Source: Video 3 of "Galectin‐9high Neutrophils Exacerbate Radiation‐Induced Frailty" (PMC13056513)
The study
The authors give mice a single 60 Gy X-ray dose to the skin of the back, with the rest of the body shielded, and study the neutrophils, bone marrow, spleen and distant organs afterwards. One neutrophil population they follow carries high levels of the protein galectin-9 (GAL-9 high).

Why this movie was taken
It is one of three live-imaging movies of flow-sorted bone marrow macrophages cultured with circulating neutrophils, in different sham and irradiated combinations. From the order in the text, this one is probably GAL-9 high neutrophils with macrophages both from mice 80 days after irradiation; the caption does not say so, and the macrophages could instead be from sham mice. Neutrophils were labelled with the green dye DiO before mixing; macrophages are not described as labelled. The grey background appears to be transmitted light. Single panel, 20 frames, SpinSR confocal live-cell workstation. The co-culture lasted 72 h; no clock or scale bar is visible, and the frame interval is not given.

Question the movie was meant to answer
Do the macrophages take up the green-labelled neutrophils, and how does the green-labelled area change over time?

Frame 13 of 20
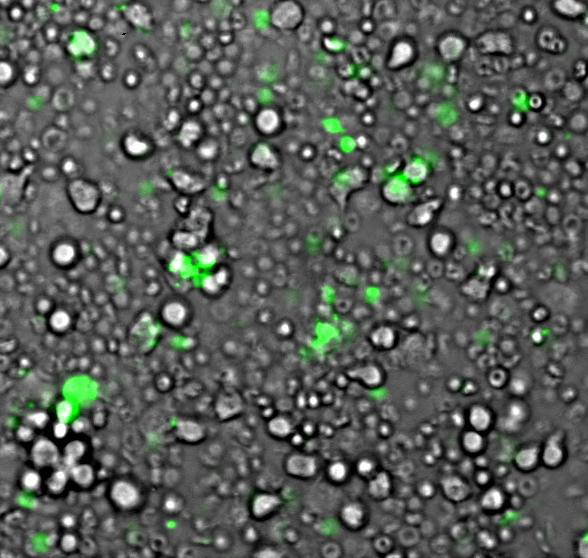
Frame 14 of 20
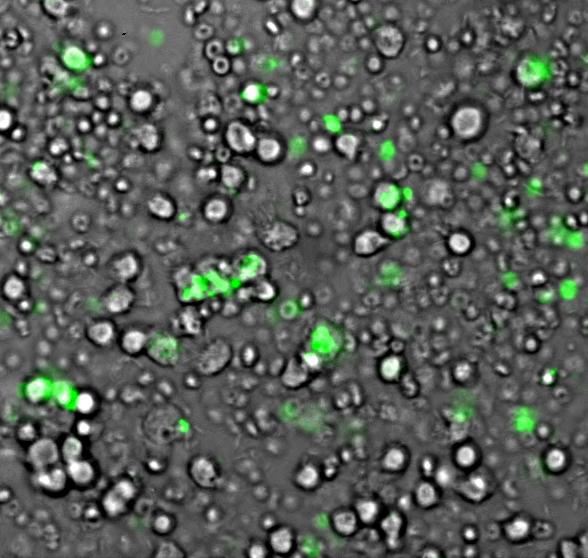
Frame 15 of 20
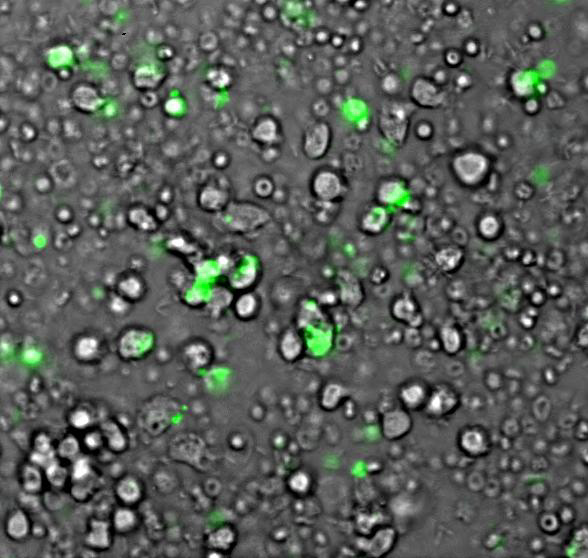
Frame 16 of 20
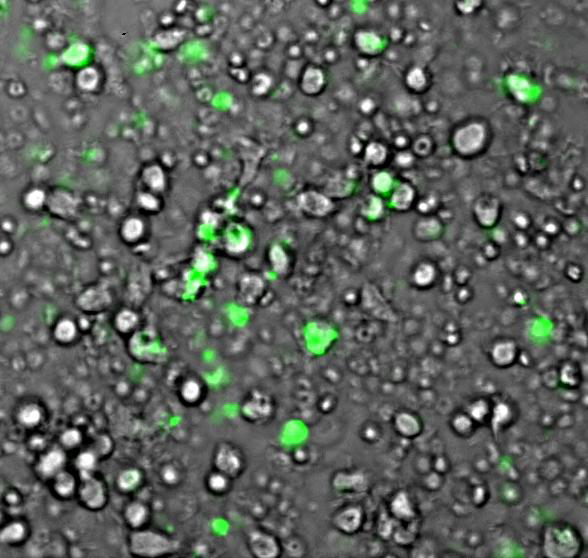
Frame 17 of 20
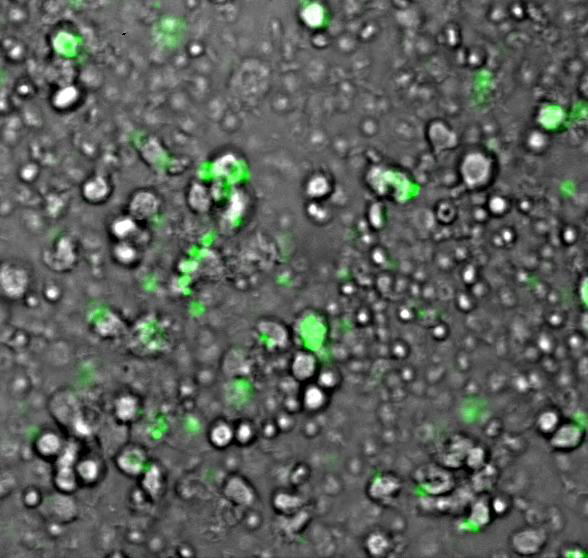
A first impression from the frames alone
Labelled cells shift from drifting through to being held in place, so retention could explain the late rise in label. Seen: in frames 1-12 most labelled cells change place or vanish between frames. From about frame 13 or 14 several bodies recur near the same sites to the end. These include a DiO-rimmed cell with a refractile core near the upper-left corner, not described in the notes, one near the upper-right edge that shifts only slightly, the second stationary body and the central clump. A further aggregate with label at its edges forms toward the lower right. Inference: the culture may become adhesive or gel-like through extracellular DNA, protein, bacterial matrix or strengthened cell adhesion. Label would then persist because material is trapped, not only because macrophages fail to eat it. Identity between frames is judged by position and appearance.

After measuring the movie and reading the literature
Some labelled clumps stay put; most cells move
Late in this one movie about a quarter of the large green-labelled bodies stay in place while similarly sized unlabelled cells do not, but labelled bodies were held just as often at the start, so neither a change with time nor a setting gel is shown.

Green area in a macrophage-neutrophil culture can persist because cells are not eaten, because eaten label is not destroyed, or because labelled bodies stay in view. The first reader proposed that labelled cells switch, from about frame 13, from drifting to being held, perhaps by a gel.

What speaks against a switch comes first. Large labelled bodies were held in 19/86 cases in frames 1-6, 10/94 in frames 7-12 and 40/161 in frames 13-20. Late and early are alike (p=0.37), and a test that respects time order gives p=0.158. The middle dip overlaps a focus or contrast change; real cells pasted there at fixed positions were recovered as held only 13% of the time. Several sites were already fixed in frame 1. Neither of the two companion movies shows a late rise, and both hold labelled bodies late as often as this one (12/44 and 15/46).

The late sites themselves are real. The upper-left cell and second body persist from frame 13 to 20 with steps of 4-6 px, where chance gives almost none. The upper-right body shifts slowly; the lower-right aggregate appears only at frame 17.

A field-wide gel is not supported. Holding of unlabelled cells falls from 0.25 to 0.11, with 0.08 expected by chance, while late pasted cells are recovered 86% of the time. None of 260 unlabelled grey bodies of similar size was held late, although this segmentation also misses many held labelled bodies (7/61). Small neighbours of the fixed upper-left cell change every frame.

What remains is selective: a quarter of large labelled bodies stay put late, and 26/40 of these overlie a large grey body, against 0.28 by chance. Moving labelled bodies also do so more than chance (51/121), and the companion movies do not show extra overlap for held ones. Attachment to macrophage-like cells is therefore an inference. Macrophage identity, uptake versus tethering, and any role of adhesion, DNA, CD47 or GAL-9 are untested: no marker, z-stack or treatment exists here. Held area is larger late (3293 vs 1396 px early), but non-held area rises too at the stricter linking distances, so retention adds to late label without explaining it alone.

The paper plots hourly area, nearly flat for Panel 3, and reads it as resistance to clearance, proposing CD47. The nearest opened study shows uneaten NETs rescued by CD47 blockade. The new part is small: positions in one field. A macrophage marker, z-stacks, shorter intervals and replicate fields would decide it.

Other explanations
1. No change with time; the apparent switch is a mid-movie focus/sampling dip plus more labelled bodies late: about 30%. For: 19/86 early vs 40/161 late, circular-shift p=0.158, poor mid-window control. Against: the number held and held area do rise. It is compatible with selective holding as a static property, which I include in the best reading.
2. Whole-culture gel (extracellular DNA, protein, bacterial matrix): about 3%. For: grainier late frames. Against: unlabelled holding falls to near chance with a working late image control (86%). A local mesh at clumps is untested.
3. Large clumps simply settle: about 8%. Against: size-matched unlabelled bodies 0/260 held late, though that segmentation under-detects holding. Clump weight was not measured.
4. Different cells re-occupying a site: about 4% for the long tracks; null near 0. Short tracks at 15-18 px are less safe because the interval is about 1 h.
5. Camera artefact or drift: under 1%; held bodies jitter and change shape.

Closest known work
Nearest opened: PMC10445685 (passages), time-lapse of labelled neutrophils with macrophages; NETs stay uneaten unless CD47 is blocked. Same: persistent uneaten label in co-culture. Differs: ANCA-induced NETs, 1 h, no positional holding. 
PMC13056513 (source, opened): same movie, area persistence reported, holding not. 
PMC12229712 (opened, passages): live neutrophils entrapped within macrophages via alphaM-beta2; P. gingivalis/gingipain treated, not irradiation. 
PMC10777075 (opened, passages): neutrophil swarm clusters on microbial patterns within 1 h. 
PMC12542999 (opened, passages): NETs impair efferocytosis through MerTK cleavage. 
PMC11150550, PMC10452646: abstract openings only, galectins in endothelial adhesion. 
Left as new: only the position measurements in this movie.

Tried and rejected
Grey patch matching was insensitive: plainly held labelled bodies often fell below its cut-off. Dense grey peak detection had high chance levels. Injecting positions only did not test detection; replaced by pasting real cell images, which showed that the mid window cannot be trusted. Size-matched segmentation under-detects holding (label-bearing 7/61 late). One run returned nothing. Whole-field registration gave no consistent drift and is unreliable after frame 13. My earlier claim that retention explains half to nearly all of the mid-to-late gain is narrowed, because the mid window fails its control.

